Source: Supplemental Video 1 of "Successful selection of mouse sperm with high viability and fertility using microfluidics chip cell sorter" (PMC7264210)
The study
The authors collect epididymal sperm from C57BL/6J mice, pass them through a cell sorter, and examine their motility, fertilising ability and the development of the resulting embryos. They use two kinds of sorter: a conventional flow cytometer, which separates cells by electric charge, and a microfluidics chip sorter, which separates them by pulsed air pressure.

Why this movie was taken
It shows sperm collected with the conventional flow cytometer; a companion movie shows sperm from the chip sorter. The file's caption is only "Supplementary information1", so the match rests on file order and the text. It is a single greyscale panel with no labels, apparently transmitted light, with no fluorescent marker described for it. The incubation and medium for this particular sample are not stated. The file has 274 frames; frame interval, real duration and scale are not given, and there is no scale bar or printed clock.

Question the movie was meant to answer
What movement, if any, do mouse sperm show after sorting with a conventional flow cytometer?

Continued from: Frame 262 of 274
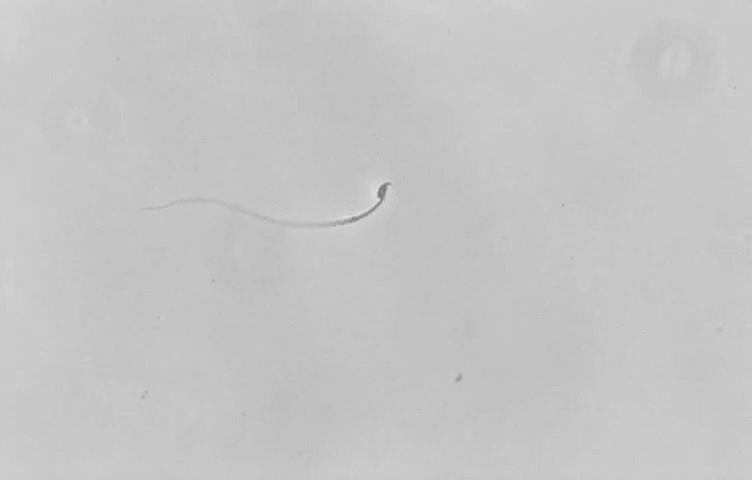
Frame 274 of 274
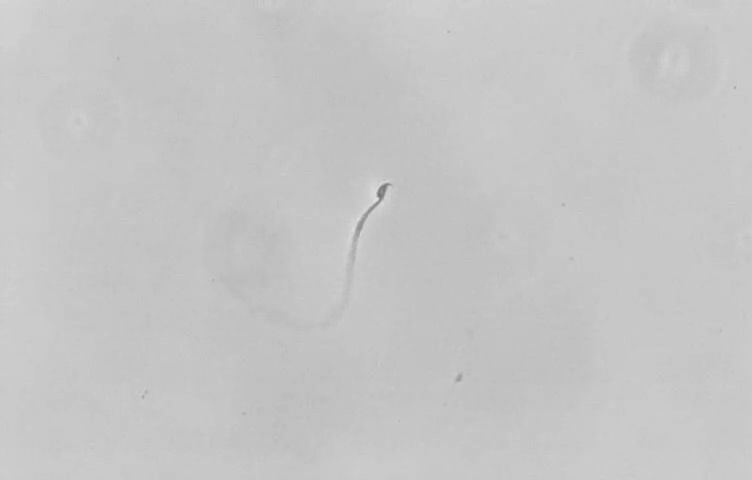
The pro-hook dyneins take over once more, so the movie ends with this sorted sperm starting another stroke. The midpiece finishes unbending and is nearly straight by about frame 267. From about 269 a pro-hook bend forms around the thickening and deepens, swinging the adjoining principal piece roughly 75–80 degrees toward the hook over the interval. The older pro-hook bend runs off the tip by about 266. The anti-hook bend then tightens in the principal piece while the distal tail hardly rotates, consistent with drag holding that end back. The tail fades again, supporting an out-of-plane component.

This S-shape matches frames 56, 140 and 200, giving cycles of about 84, 60 and 74 frames and an average of about 73. Dynein switching and ATP supply therefore last throughout the recording without visible decline. The head never leaves its place, so this cell shows sustained flagellar beating but no progressive swimming. Whether sorting caused the apparent tethering, or other sorted sperm behave alike, cannot be judged from one cell.

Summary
A sperm tail beats when axonemal dyneins, fuelled by ATP, slide microtubule doublets, with activity alternating between opposite sides. In this sorted mouse sperm, that alternation continues to the last frame. The movie opens in a bend toward the hook; the midpiece reverses at about frame 12, holds an anti-hook bend and releases it from about frame 44. A new pro-hook bend forms by frame 58 and deepens into a broad C by frame 74. It then moves down the principal piece as an opposing bend starts behind the neck by frame 91. That anti-hook bend grows tailward around a thickened region, is held, and releases quickly just before frame 129. A new pro-hook bend follows by frame 139. Anti-hook release recurs from about frames 187 and 261. Matching S-shapes near frames 56, 140, 200 and 274 give cycles of about 84, 60 and 74 frames, averaging about 73, with no progressive slowing. The head stays in place, probably stuck to the glass, so the beat bends the tail and moves fluid without swimming. Dynein switching is inferred from shape, not seen directly.

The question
The movie answers the question partly. This sperm, presumably from the conventional cytometer, shows sustained, alternating flagellar beating: bends reverse and travel along the tail between frames 1 and 23, 58 and 91, and 129 and 169, and the beat still restarts by frame 274. It shows no progressive swimming, because the head keeps its place throughout. Tethering hides whether the beat could propel a free cell. With no frame interval, beat frequency is unknown. In the companion movie, presumably of chip-sorted sperm, the heads turn and shift between frames within small areas, so those cells are not held in the same way. One tethered cell, without an unsorted control, still cannot show what fraction of sperm remain motile, whether sorting changed their movement, or which sorter preserves it better.

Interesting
1. The anti-hook bend is held for a variable time: release begins roughly 27, 35, 23 and 33 frames after the matching S-shape in strokes one to four. Noisy dynein detachment could explain this, or dropped frames. Confidence is moderate to low. Timestamped high-speed recording of many sperm, with calcium imaging, would test it.

2. Over a whole beat the midpiece and the middle-to-distal principal piece bend strongly both ways, while the early principal piece just beyond the thickening bends least. Anti-hook bends seem to jump across this stretch at release; pro-hook bends pass along it more continuously. Local stiffness near the junction, perhaps with a retained cytoplasmic droplet, or asymmetric dynein control could be responsible. The pattern is fairly clear, its cause uncertain. Curvature tracking with membrane and mitochondrial dyes, comparing sperm with and without droplets, would help.

3. The distal tail repeatedly fades at the same phase, from about frames 55, 139 and 199 and again by 274, suggesting a three-dimensional beat. Confidence is moderate, since defocus cannot give direction and fast movement could also blur the tail. Fast multi-plane or holographic imaging of tethered and free sperm, sorted and unsorted, would show whether tethering or sorting affects it.

